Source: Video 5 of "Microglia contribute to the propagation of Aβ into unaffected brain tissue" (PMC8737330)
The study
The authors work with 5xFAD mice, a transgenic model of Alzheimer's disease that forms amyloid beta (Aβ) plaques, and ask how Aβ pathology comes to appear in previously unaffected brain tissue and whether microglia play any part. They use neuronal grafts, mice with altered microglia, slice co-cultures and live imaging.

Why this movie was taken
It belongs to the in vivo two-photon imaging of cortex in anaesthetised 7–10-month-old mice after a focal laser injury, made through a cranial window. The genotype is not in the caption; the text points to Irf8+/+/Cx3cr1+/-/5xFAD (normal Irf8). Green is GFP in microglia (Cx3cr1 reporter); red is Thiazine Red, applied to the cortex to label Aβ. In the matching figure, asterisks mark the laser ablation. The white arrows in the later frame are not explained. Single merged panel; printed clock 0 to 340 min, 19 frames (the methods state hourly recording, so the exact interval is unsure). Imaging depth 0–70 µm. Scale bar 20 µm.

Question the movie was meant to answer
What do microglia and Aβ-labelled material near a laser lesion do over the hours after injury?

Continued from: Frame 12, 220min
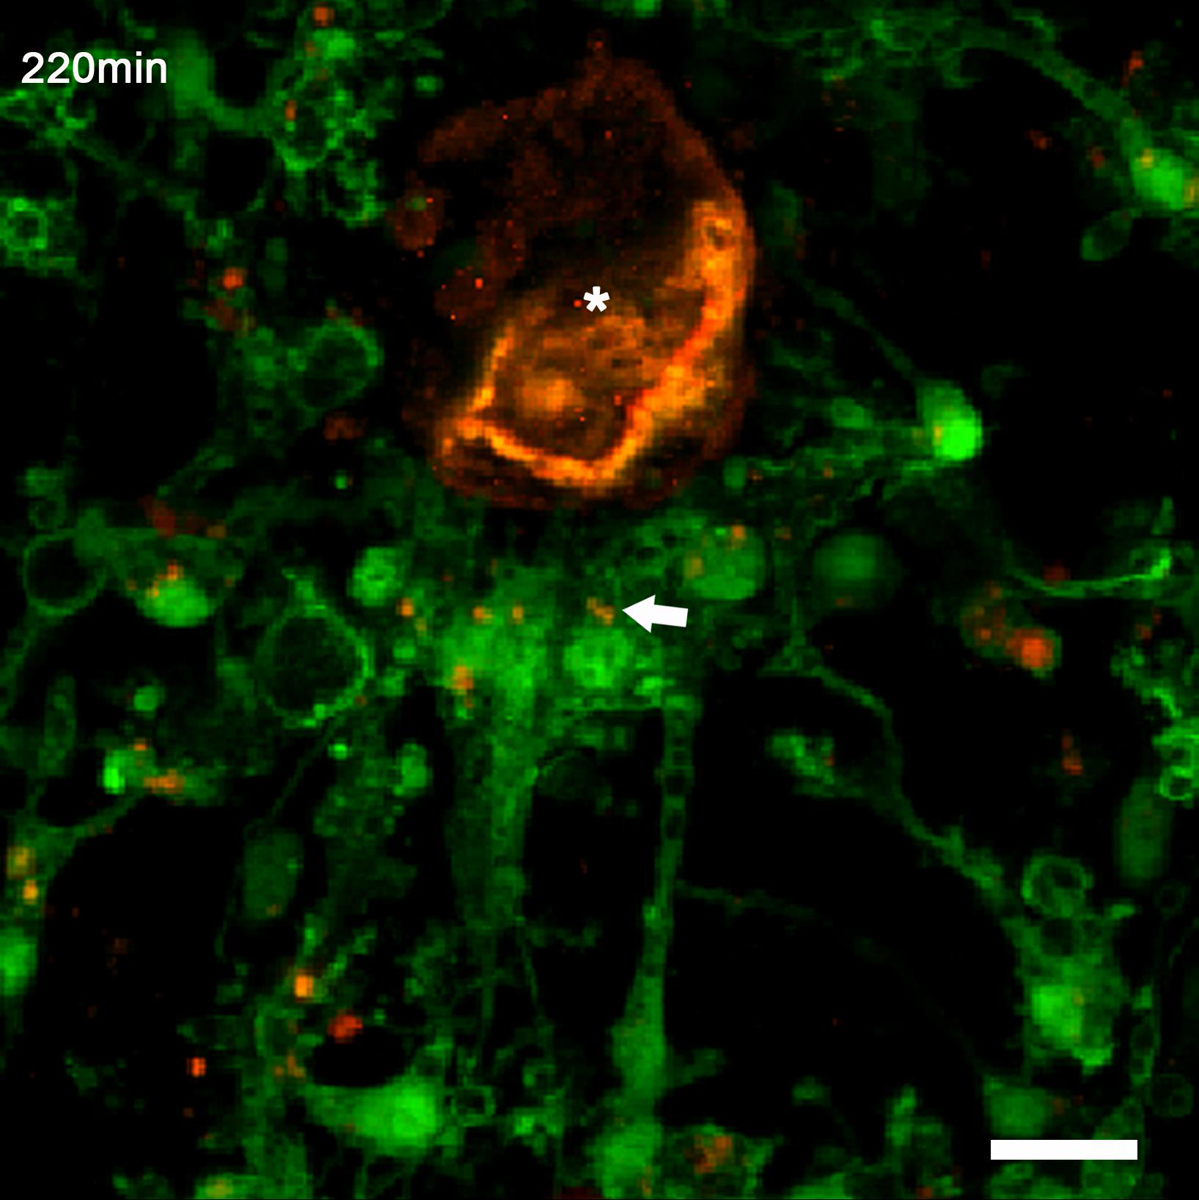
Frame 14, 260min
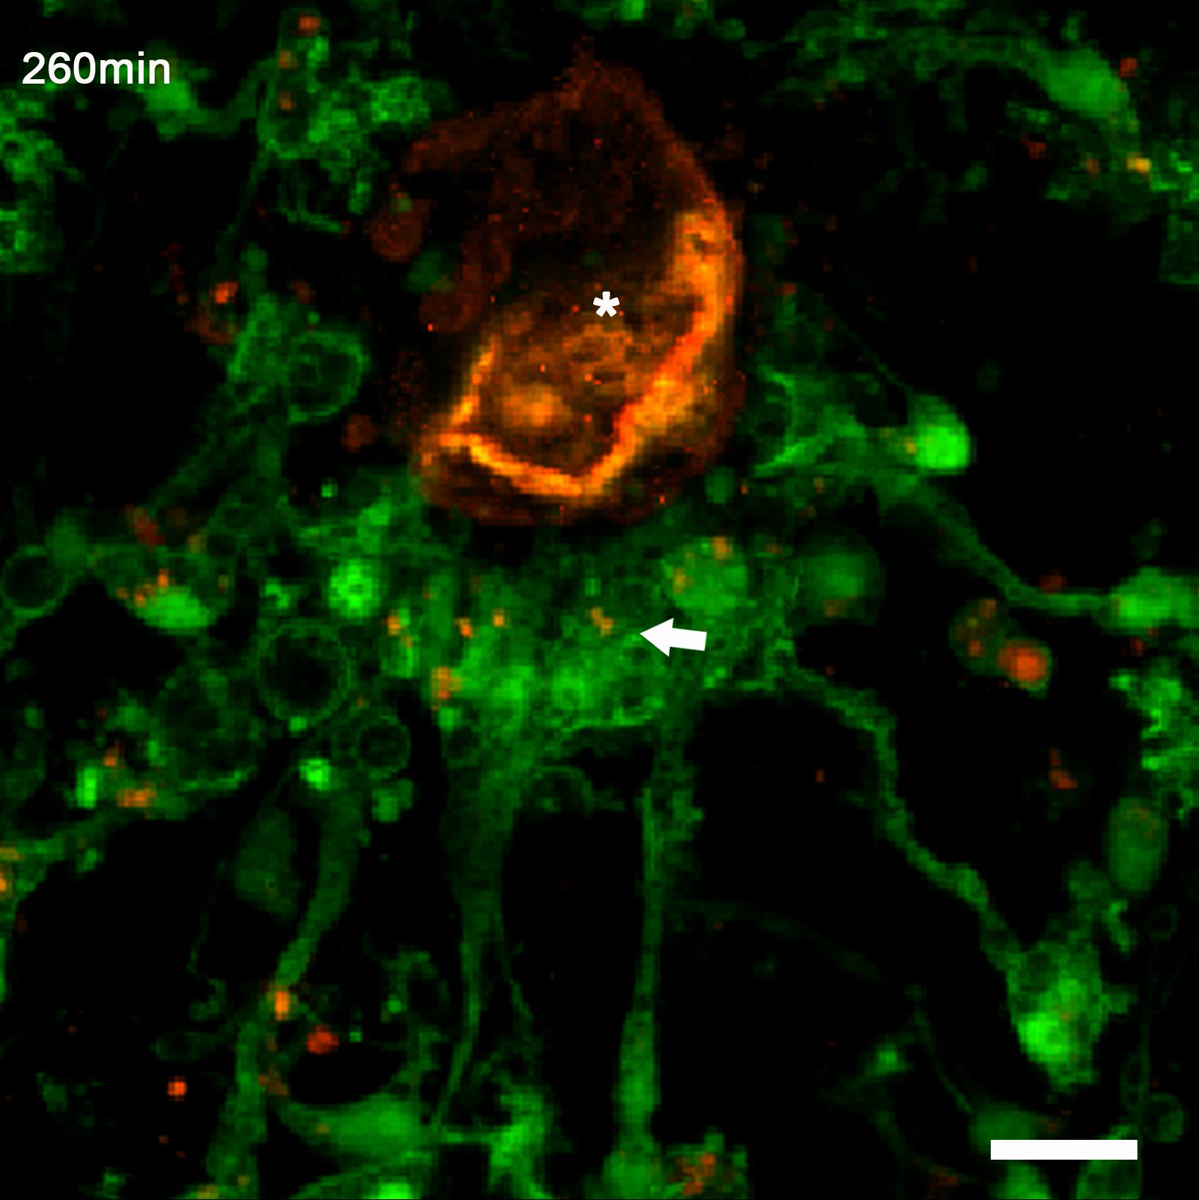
The microglia are now consolidating beside the lesion, while outlying cells reach in with processes rather than moving their bodies. The spot-carrying microglion has essentially parked. Discounting drift, its paired Thiazine Red puncta (arrow) shift only 2–3 µm, mostly sideways, and its compact soma blends into a GFP sheet that spreads beneath the round cell. This fits a migrating cell flattening against its neighbours, though overlap in the projection also blurs outlines. Its Aβ-like cargo stays outside the lesion.

On the opposite flank, microglial processes thicken and lengthen beside the injury. A cell farther out sends a process about 15 µm inward to the side cell's base. Below, another long process consolidates toward the cluster, yet the Thiazine Red spot along it stays put, so process growth alone need not transport Aβ. The swelling on the side track has narrowed and drawn back by about 4–5 µm toward its soma, so no cell body has advanced along that track.

The GFP ring stays open and a smaller one appears nearby, which favours wrapped cells or lasting vacuoles over a briefly closing phagocytic cup.

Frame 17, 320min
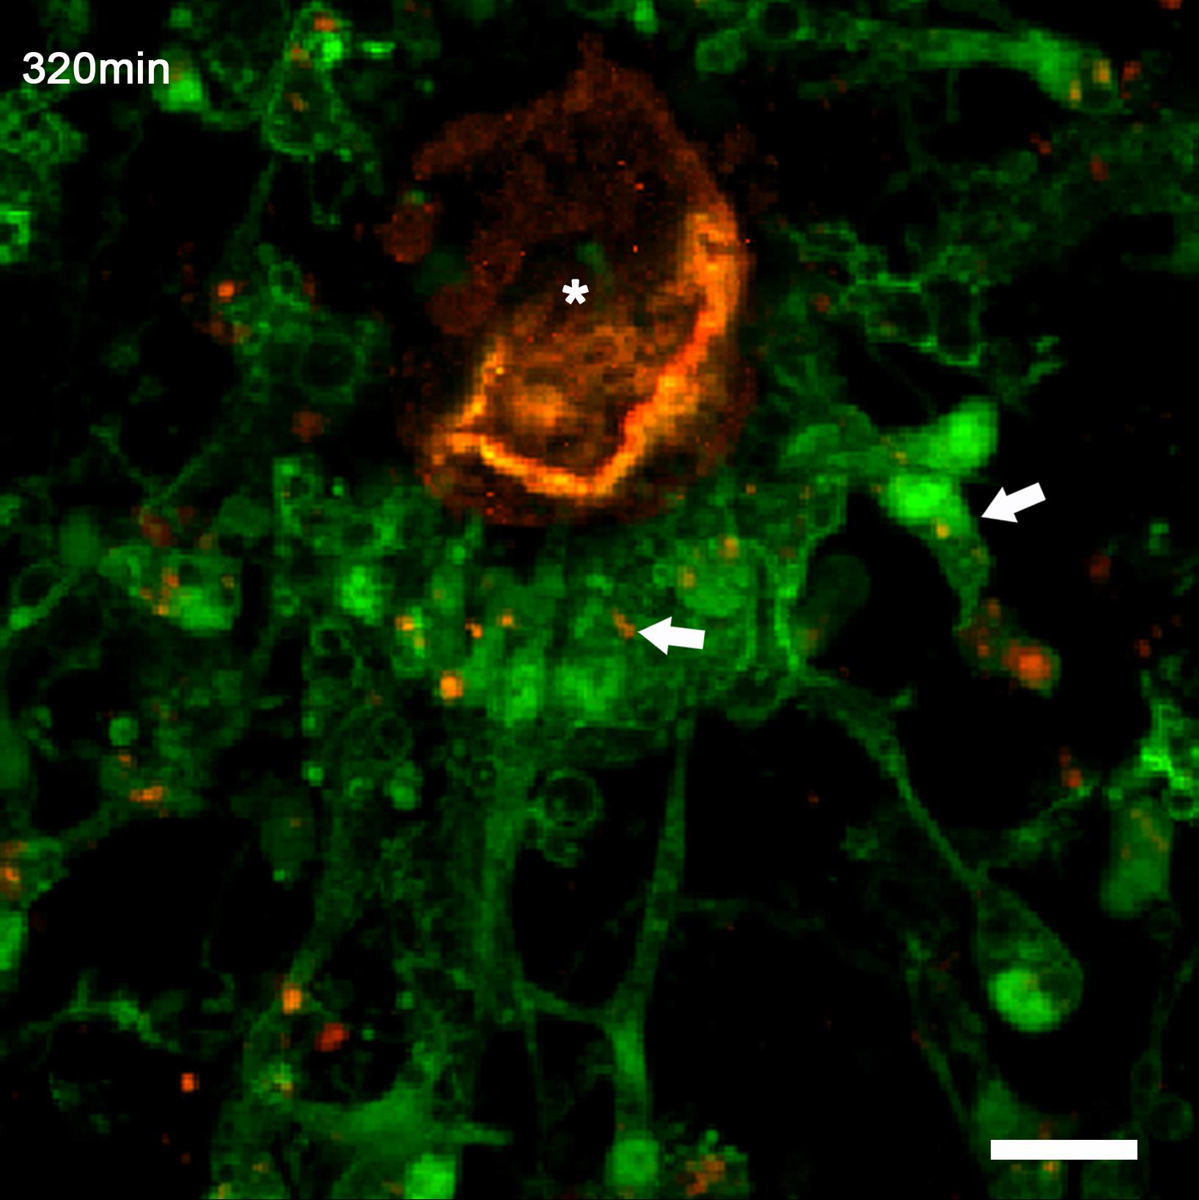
A second microglia is now carrying Thiazine Red-labelled material toward the lesion. It is the outlying cell whose process had reached the side cell's base, so I was wrong to cast it as reaching in without moving its body. The soma barely moved for 20 min, then advanced about 12 and 21 µm in successive 20 min periods, ending beside the side cell. The process apparently served as a leading track. At least one spot (arrow) travels with it, now behind the soma, so cargo need not lead. The trailing tail ends beside a large Thiazine Red spot that stays put, which again argues against drift. The moving spot remains roughly 30 µm from the lesion edge.

The distant cell with the long process has also begun to follow it: after hours in place, its soma moves about 6 µm toward the cluster between 300 and 320 min.

The first carrier stays parked. A lacy microglial arbor has spread over the flank above the side cell, broadening coverage. The 13 µm GFP ring has shrunk, to about 10 µm by 300 min and a remnant of some 5 µm by 320 min. A closing phagocytic cup or vacuole would do this, but so would a rounded structure shifting in depth.

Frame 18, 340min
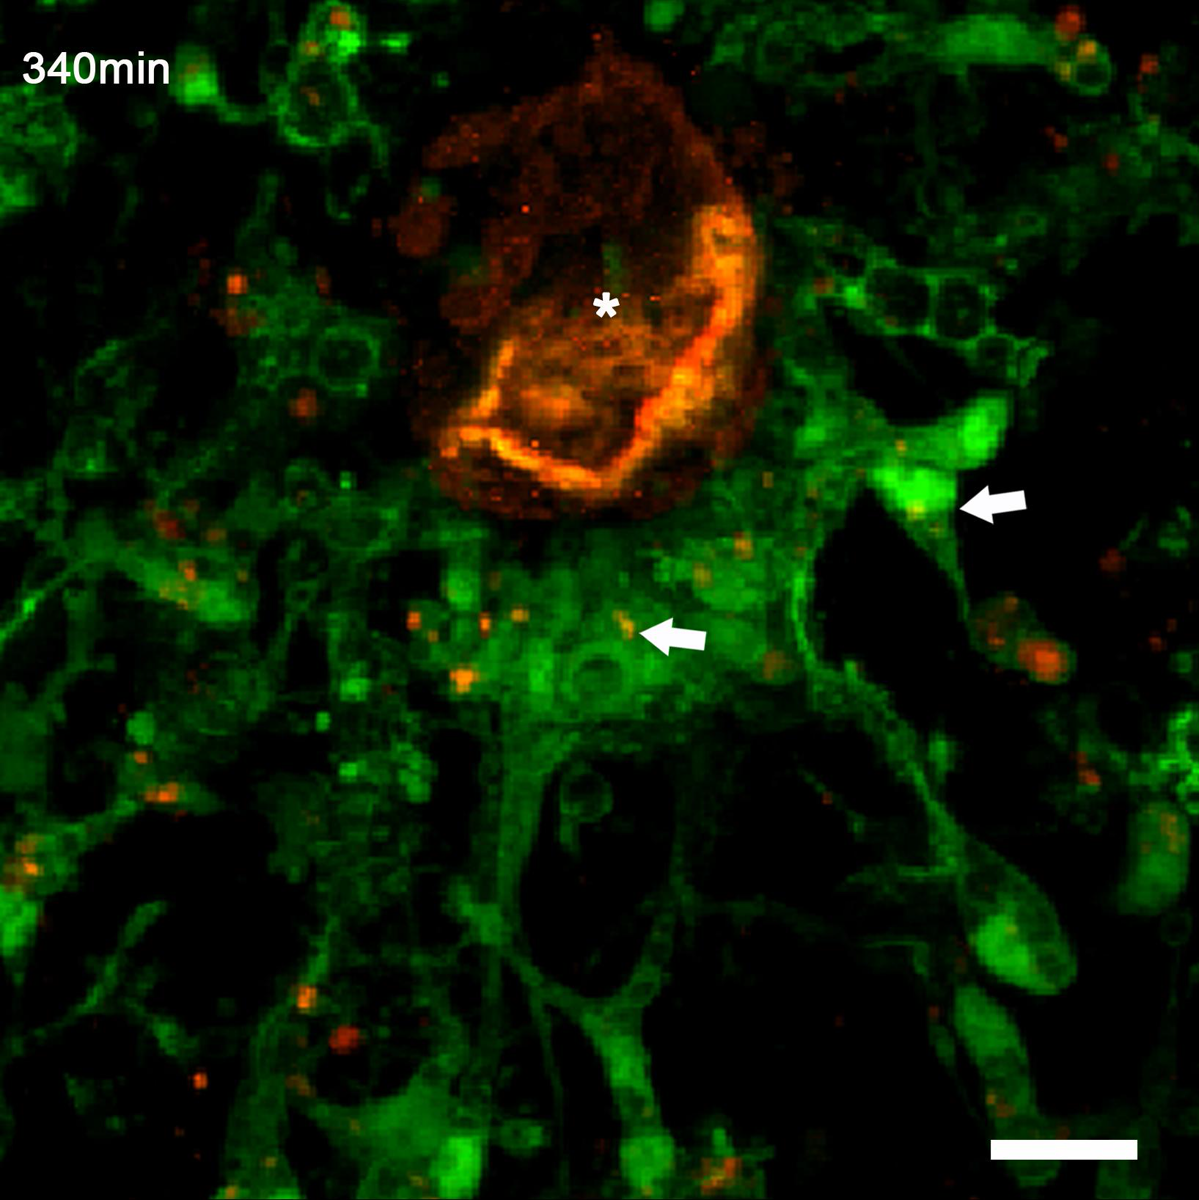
Microglia are still being recruited from farther away, while those that have arrived are settling. Allowing for slight tissue drift, the distant cell moves its soma another 7 µm along the long process it had earlier kept pointed at the cluster without following. Behind it, another elongated microglia with small Thiazine Red spots comes into fuller view. It may be following, though depth could contribute. The side track is being rerouted: its link to the cluster has faded while a branch from its base joins the first migrators' track.

The second carrier has slowed: its soma advances only about 2 µm, while a spot (arrow), probably the same one, shifts about 5 µm and now overlaps the soma. Its tail has thinned, consistent with rear contraction drawing cargo forward. The first carrier stays parked within GFP that looks more confluent, probably flattened, interlocking cells. Just behind its spot, a GFP ring about 8 µm across replaces the brighter body seen at 320 min, perhaps a vacuole or a wrapped neighbour.

The lesion interior remains almost free of GFP, and its far end lacks a continuous barrier. Over 340 min, then, two microglia moved Aβ-like material toward injury, stopping outside it. The movie supports cellular transport, but shows neither release nor new plaque formation.

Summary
Microglia sense tissue damage, polarise, migrate and spread over the injured area. The signal here is probably ATP or other damage cues, which the movie does not identify. At 0 min little microglial GFP bordered the lesion. By 40 min spindle-shaped microglia were aimed at it. The leading one moved about 36 µm between 40 and 100 min. Its follower moved about 65 µm between 40 and 160 min, reaching roughly 0.8 µm/min, with a Thiazine Red spot just ahead of its soma. By 180 min it had stopped beside the lesion, and by 260 min it was blending into a sheet of GFP, probably flattened neighbouring cells and processes. A second loaded microglia first extended a process, then moved about 33 µm between 280 and 320 min with labelled material, before slowing by 340 min. A distant cell kept a long process toward the cluster for hours before its soma advanced about 13 µm between 300 and 340 min. Others sent only processes, or stayed put like the round, spot-bearing cell. Coverage thickened on the near side and one flank, but the far end had no continuous barrier and the interior stayed nearly free of GFP.

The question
Microglia gather around the lesion, and at least two carry Thiazine Red-labelled material toward it. The movie answers this partly. Carriage is well supported: the first spot and its soma travel together from 40 to 160 min, while spots elsewhere stay nearly fixed. The second carrier is less certain: its approach shows between 260 and 340 min, but spot identity is only probable. Both loads stop outside the lesion, the first about 15 µm and the second about 25 µm from its edge. A companion recording from the same paper shows another loaded microglia travelling toward a lesion over 400 min and also halting short of the ablation mark. A merged projection cannot prove the material is inside cells or is Aβ, and neither release nor plaque seeding appears. There is also no uninjured comparison.

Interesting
The second carrier's process reached the side cell's base before its soma advanced in a burst, and the distant cell also extended first and moved later. Leading processes before soma migration are known near laser lesions (PMC13476746). The process may anchor while the rear contracts, as in the two-step migration of some neurons. I am moderately sure of the sequence and unsure of the mechanism. Faster imaging with a nuclear label, with or without myosin II inhibition, would test it.

The round cell holds its spots beside the lesion for 340 min while neighbours migrate and then overlap it. It may be injured, heavily loaded or insensitive to the attractant. I am confident that it stays, not why. Viability dye, calcium imaging and P2RY12 staining of the same cell would help.

GFP rings, some about 13 µm across, appear around the lesion; one seen from 220 min narrowed to about 10 µm by 300 min and some 5 µm by 320 min, and was gone by 340 min. They could be processes wrapping neurons, phagocytic cups or large vacuoles. I am confident they exist but not of their identity, and a depth shift could explain the narrowing. Dense z-stacks with neuronal and lysosomal labels would separate these possibilities.

